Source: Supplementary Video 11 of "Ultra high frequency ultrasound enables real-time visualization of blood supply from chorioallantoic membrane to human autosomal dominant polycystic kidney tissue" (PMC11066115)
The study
The authors graft human polycystic kidney tissue onto the chorioallantoic membrane (CAM, a vascular membrane around the embryo) of fertilised chicken eggs, and use ultrasound to study vessels and blood supply in the living egg.

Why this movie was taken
It is one of three clips comparing transducers of different frequency on CAM vessels (71, 46 and 22 MHz). This is the 22 MHz clip (UHF22 transducer, central frequency 15 MHz). The screen header prints "15 MHz"; "Ei 70 mhz" is only the study name. Single panel, greyscale ultrasound; brighter means a stronger echo. No dye, label or genetic marker; the legend mentions no graft. In this study saline was placed on the CAM for imaging. Depth increases downwards, with a scale at right from 1.3 to 26 mm. The printed counter runs from 1 to 96; no clock is shown. Clips in the study were 6 s long, but the frame interval of this one is not given. The paper does not name the individual layers in the clip.

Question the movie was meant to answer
What can be seen of the CAM and its vessels at this ultrasound frequency?

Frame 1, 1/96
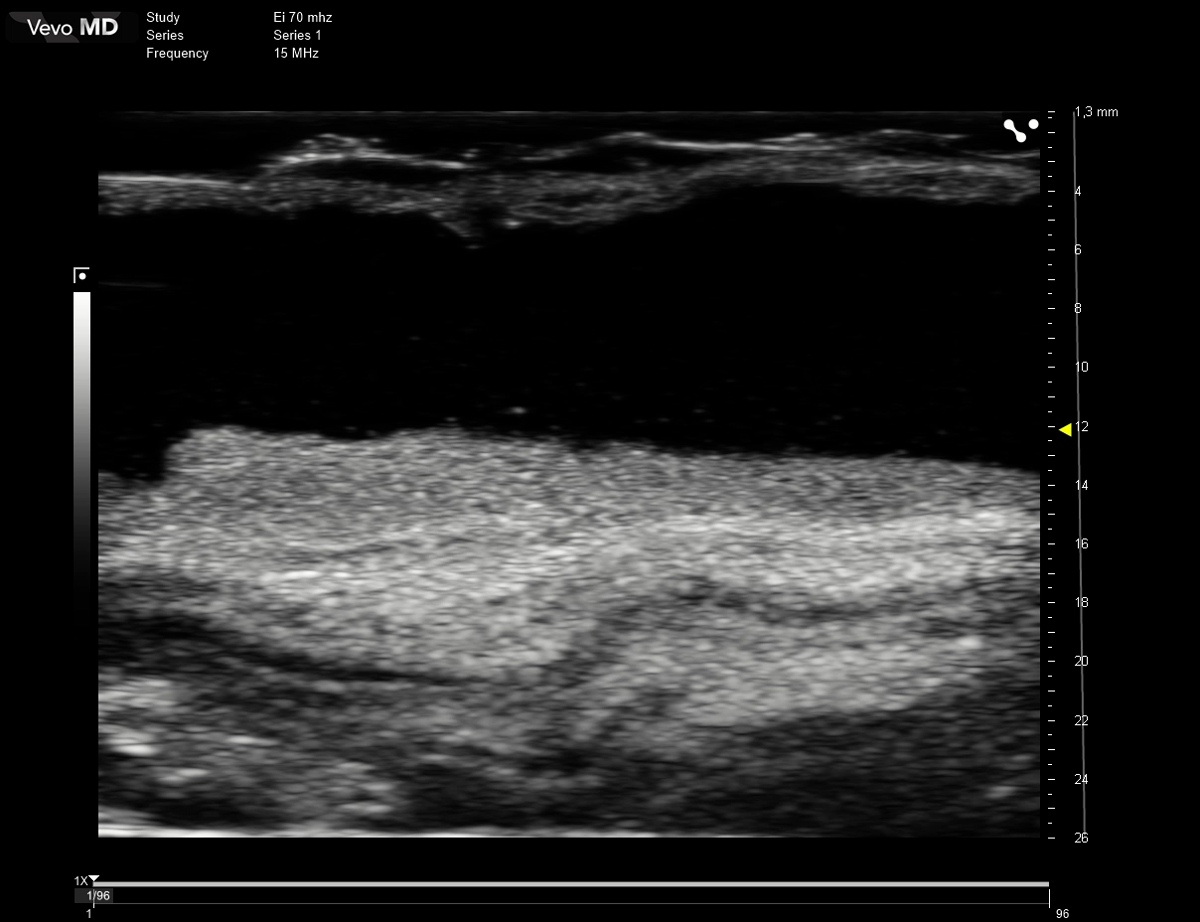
The chorioallantoic membrane is the chick embryo's lung: fused chorion and allantois enclose a vascular mesoderm, where allantoic arteries feed a dense capillary sheet under the outer epithelium and veins return oxygenated blood. The embryonic heart drives this circuit, which can also supply a graft, though none is mentioned here. The clip tests how much of this bed, and any pulse or flow, 15 MHz sound can show without a label; echoes arise where tissue, cells and fluid differ acoustically.

The membrane is probably the speckled, undulating band about 3–5 mm deep, roughly a millimetre thick, with a thin bright sheet partly lifted off it, perhaps a membrane fold or the surface of the saline. A small peak hangs from its underside beside a darker gap, which could be a larger vessel or a fold; capillaries are far too fine to resolve here. Beneath lies a nearly echo-free space several millimetres deep, most likely allantoic fluid, with sparse suspended particles near its floor. Below about 12 mm, dense echoes come from particle-rich material, possibly yolk or settled contents, crossed by darker bands; no embryonic organ is recognisable. One still frame cannot show whether blood is flowing or the heart is beating.

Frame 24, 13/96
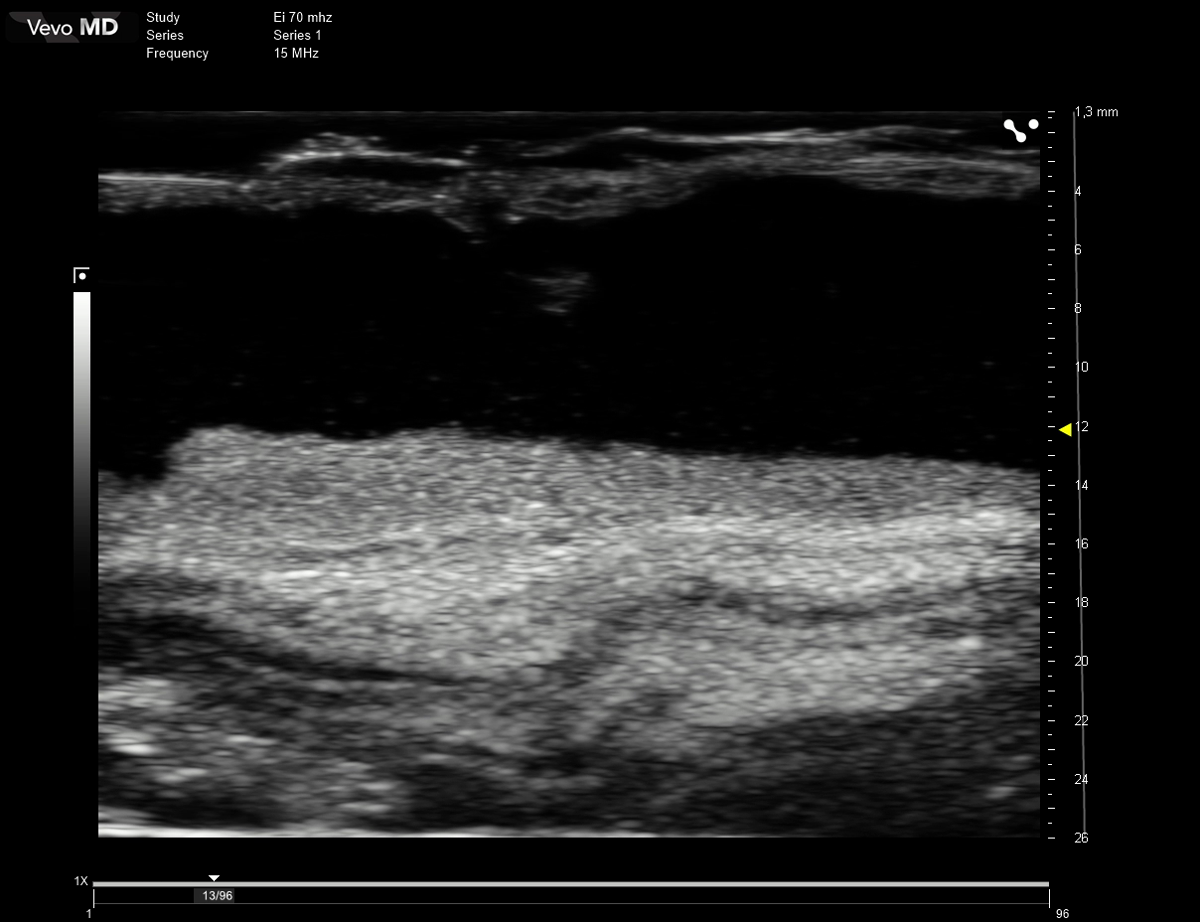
Something has entered the section within the fluid space: a faint patch of echoes about 2 mm across builds up 7–8 mm deep, below the membrane and attached to nothing visible. It is absent at first, appears at about count 9 and brightens by count 13 almost in place. It therefore probably crossed into the thin ultrasound plane from the side, rather than drifting along it. It could be an embryonic part shifted by spontaneous movement, a membrane fold, or a loose clump of material; its shape does not yet decide this.

Near the floor, a bright suspended particle sinks by roughly 0.3 mm before fading, which supports the reading of this space as free fluid. The membrane rises by about 0.15 mm around counts 10–12, first above the patch and a count or two later farther along, as its fine texture changes. Because the deep material stays put, whole-egg motion is unlikely; the membrane is probably nudged through the fluid by whatever is arriving, with a slight change of plane possible. No rhythmic vessel-wall pulsation or blood flow can be made out.

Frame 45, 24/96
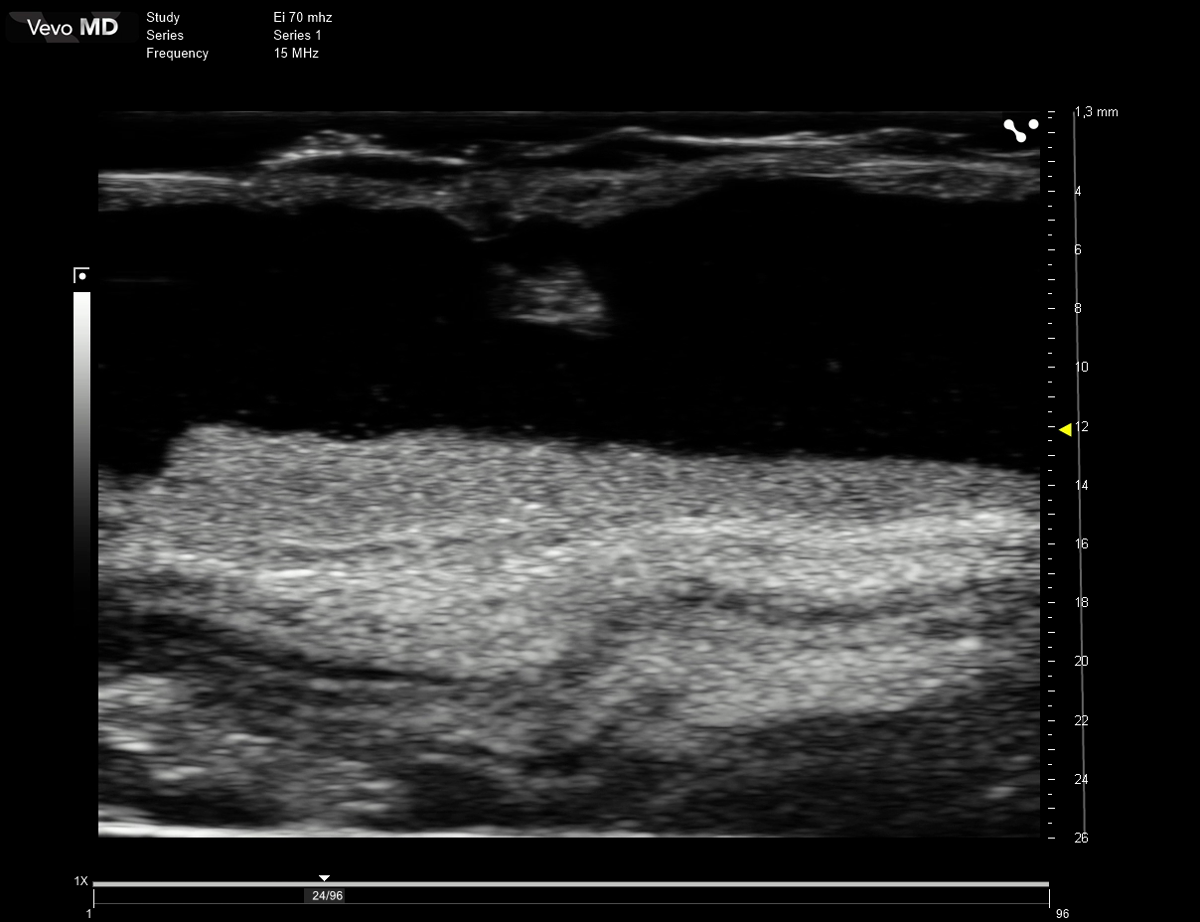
A larger part of the object in the fluid is entering the section. Its echo patch dims briefly at count 14, then grows from about 2 to nearly 4 mm across and to about 2.5 mm deep, staying near the same depth. It broadens as one textured body with a fairly definite lower edge, which favours a solid structure, such as an embryonic part, over scattering debris, though a fold or cohesive clump remains possible. The deep layer beneath it stays bright, so the object is probably soft rather than strongly sound-blocking like bone or gas. Echo-free fluid still separates it from the membrane.

The membrane also changes: the peak on its underside becomes a rounded bulge with a thin lower rim, and its fine layering blurs. This could be a vessel cut differently, a fold, or tissue displaced with the fluid. The deep contours hold, making a large probe shift unlikely, but a small one could contribute. No repeated pulse is evident.

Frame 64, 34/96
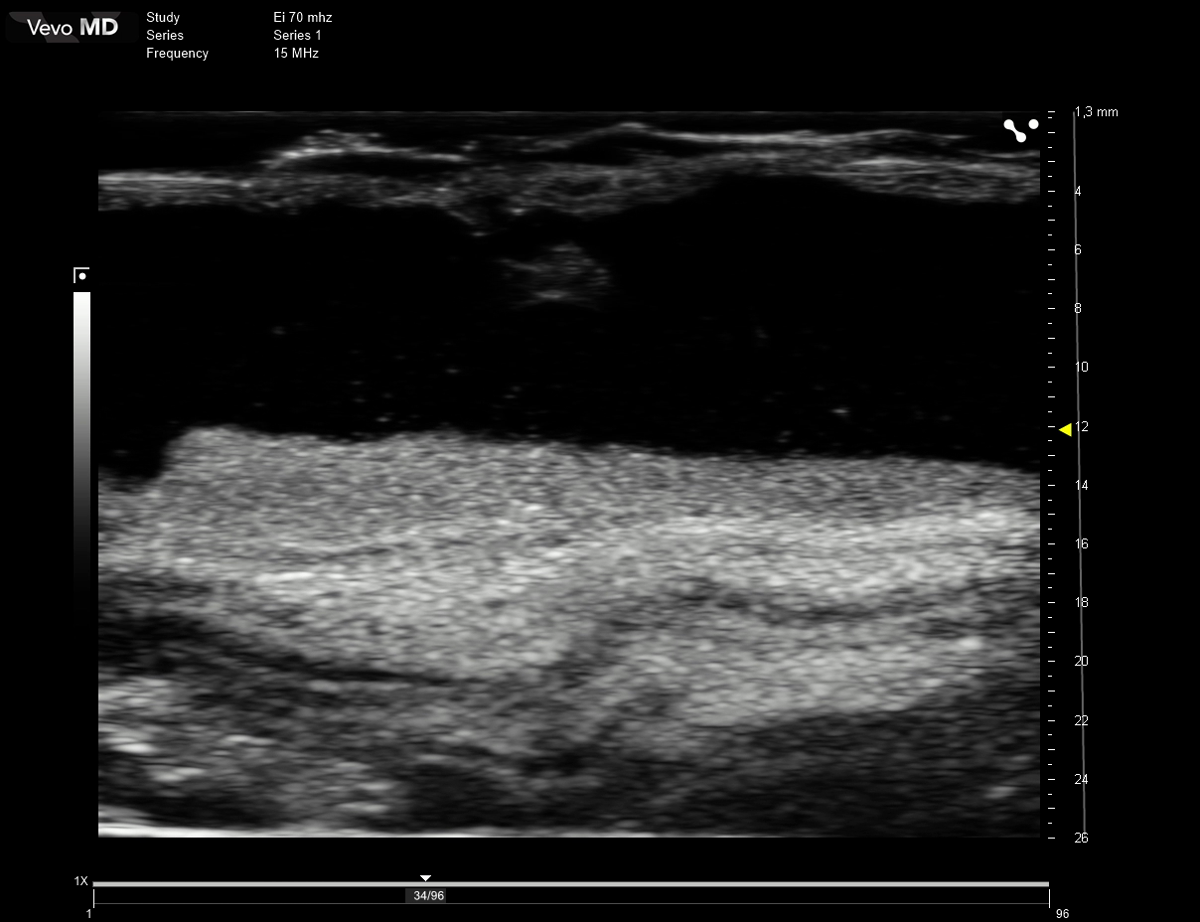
The object in the fluid is now moving in its own right, and it makes an abrupt jerk toward the membrane. It creeps up by roughly 0.4 mm from about count 25 to 32, then lifts about 0.5 mm within the single count to 33, and has just begun to sink by 34. The fluid gap above it narrows to under 1 mm. Its echo fades as it rises, which suggests it is also sliding or tilting out of the section.

A suspended particle to one side sinks steadily by about 1.5 mm over the same counts, and more specks appear above the floor. These opposite motions, over unmoving deep layers, argue against whole-egg or probe motion and fit fluid circulating around a displaced body. If this clip also lasts 6 s, the particle is probably carried by flow rather than simply settling, and the jerk reaches about 8 mm/s.

Chick embryos are known to move spontaneously, and the amnion contracts, so either could drive this; so sudden a lift suits a muscle twitch, but no limb shape or amniotic wall is visible. The membrane above the object rises by a further 0.1 mm or so, and its bulge shrinks to a narrower peak, still without a recognisable pulse.

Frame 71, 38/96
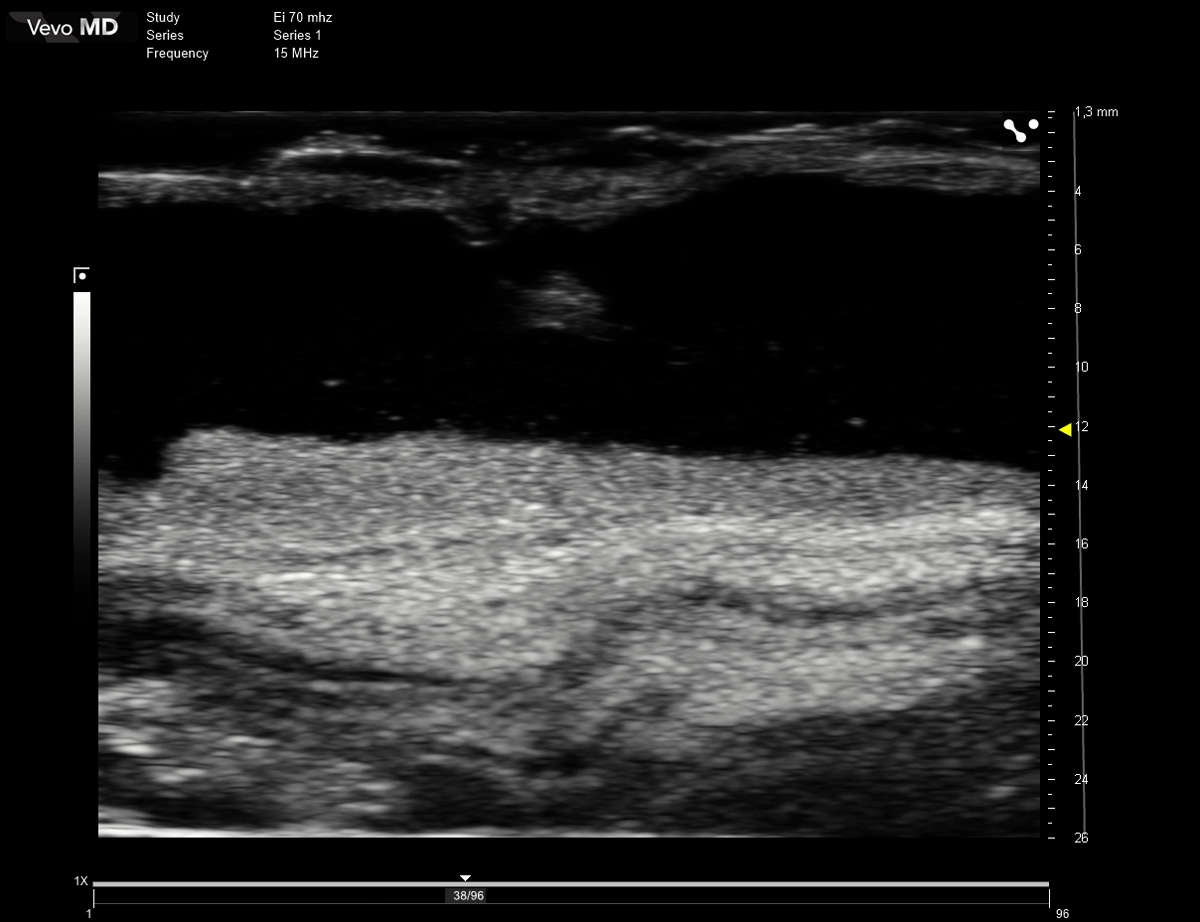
The object in the fluid has reversed direction. Having jerked toward the membrane, it now sinks by about 0.9 mm, mostly by count 37, then nearly stops, reopening the fluid gap above it. Its outline narrows and its echoes become more compact, so it is still turning or crossing the section rather than simply leaving it, as I suggested before. An up-and-down swing fits an embryonic part or an amniotic fold rocked by movement, though loose material in swirling fluid could do the same.

The tracked particle sinks only 0.3–0.4 mm further and drifts sideways, and new specks enter above the floor, so the fluid is still stirring. The deep layers hold still.

The membrane over the object settles by 0.1–0.2 mm after peaking at counts 34–35, while its stretch beyond the object is still rising, by 0.2–0.25 mm, and peaks only at 36–38. The lift therefore seems to spread along the sheet after the jerk, as in a flexible membrane pushed through fluid, and the thin upper sheet there dims as it tilts. The hanging peak extends slightly and regains a rounded lower rim around a darker interior. It could be a vessel in cross-section, but folding or a small change of plane could also reshape it; without a repeating pulse, this is not evidence of blood flow.

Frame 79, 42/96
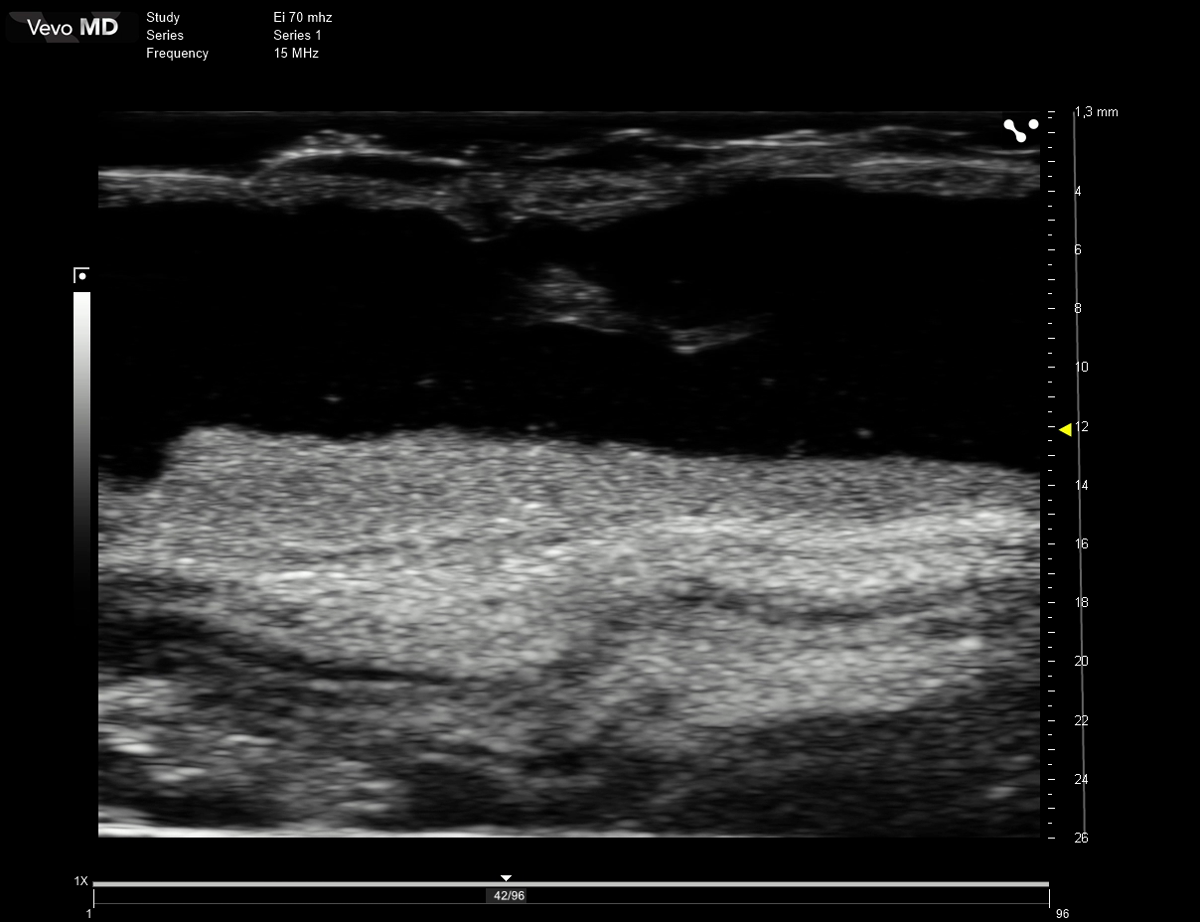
More of the object in the fluid is turning into the section, and it now looks like one long, bent or folded structure rather than a compact lump. A barely detectable echo beside it, almost 10 mm deep, brightens from about count 40 and rises by 0.3–0.4 mm. By count 42 it is a shallow V, 3–4 mm across. A thin extension from the original body's lower edge almost reaches it, and both rise slightly together, so they are probably connected. This makes loose debris less likely. A flexed embryonic part or a folded amniotic or allantoic membrane would both fit, but no skeletal or joint detail decides between them.

Meanwhile specks in the fluid sink, by about 1.2 mm for one near the new part and about 0.4–0.5 mm elsewhere, so particle speed still varies by place, as expected of stirred fluid.

The membrane's hanging peak retracts slightly, and its underside shows a sharper line nearby, probably a small change in surface angle. No vessel pulse or blood flow is resolved.

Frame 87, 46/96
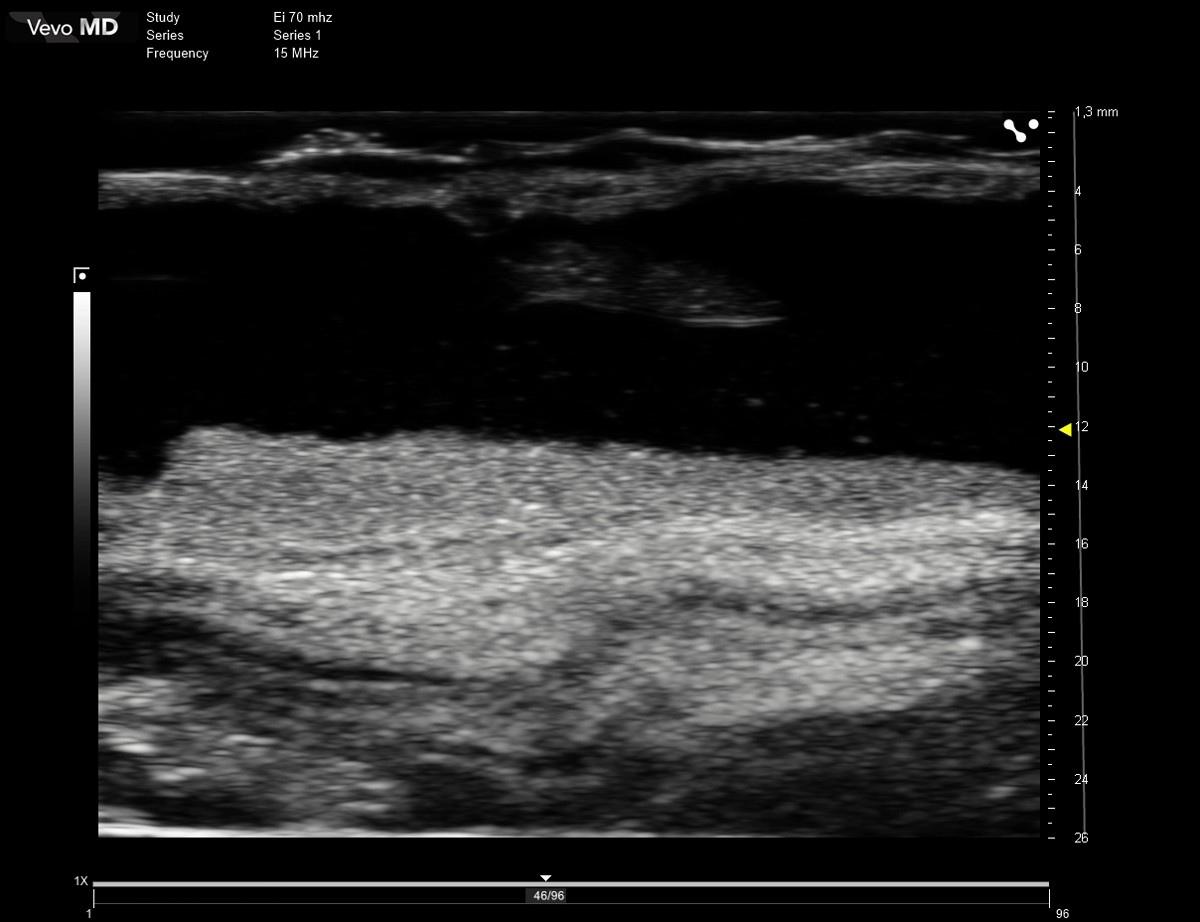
The object in the fluid jerks again, about as fast as at count 33, and it now looks like one continuous tissue body. From count 42 to 45 its main part rises by 0.3–0.5 mm, speeding up, while the V-shaped part fades from the section. Within the next single count the body lifts by another 0.4–0.6 mm and becomes a speckled wedge about 9 mm long, with a smooth, bright lower margin. The V was therefore probably the grazed edge of this body, rather than proof of a bent or folded structure, as I suggested.

Specks below keep sinking slowly, by up to about 0.7 mm, with no matching jerk, so the body is probably driven directly rather than carried by local flow. A twitch of an embryonic part fits best, but an amnion-driven shift or an abrupt roll through the section remains possible.

The membrane above begins to rise, by only 0.1–0.15 mm so far, and its hanging peak shortens, perhaps pushed by displaced fluid. The deep layers hold. This second abrupt lift comes 13 counts after the first, and the membrane moves with the body, so it is not evidence of a vascular pulse.

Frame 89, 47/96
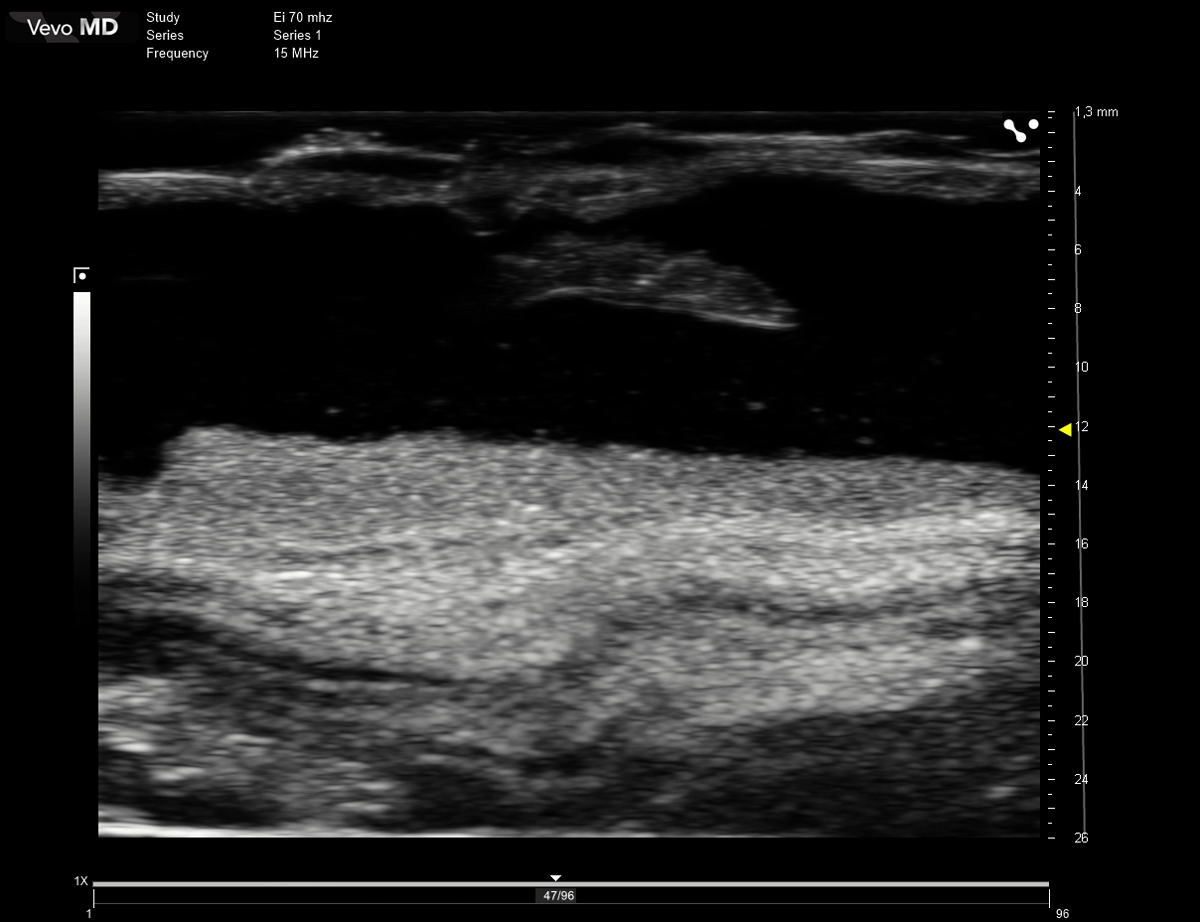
The jerk carries on for one more count, and the body swings further into the section. It now reads as solid soft tissue rather than a single thin sheet. Echoes fill it between a continuous, bright lower margin and a newly defined sloping upper one, roughly 2 mm apart, over about 10 mm. The middle of its lower margin rises about 0.2–0.3 mm while its tapered tip dips by 0.1–0.2 mm, so it probably tilts or rolls as well as lifts. That suits an embryonic part, though a thick, folded membrane is not excluded; no bone-like shadow or joint appears.

Fluid specks barely move, which again suggests the body is driven directly rather than carried by local flow. Its top comes within about 0.4 mm of the membrane without visible contact.

The membrane rises by another 0.1–0.25 mm above the body but has hardly moved beyond its tip, as expected of a push from below. A narrow dark slit within it gains sharper borders. This could be a vessel cut lengthwise or a gap between layers; one frame shows neither pulse nor flow.

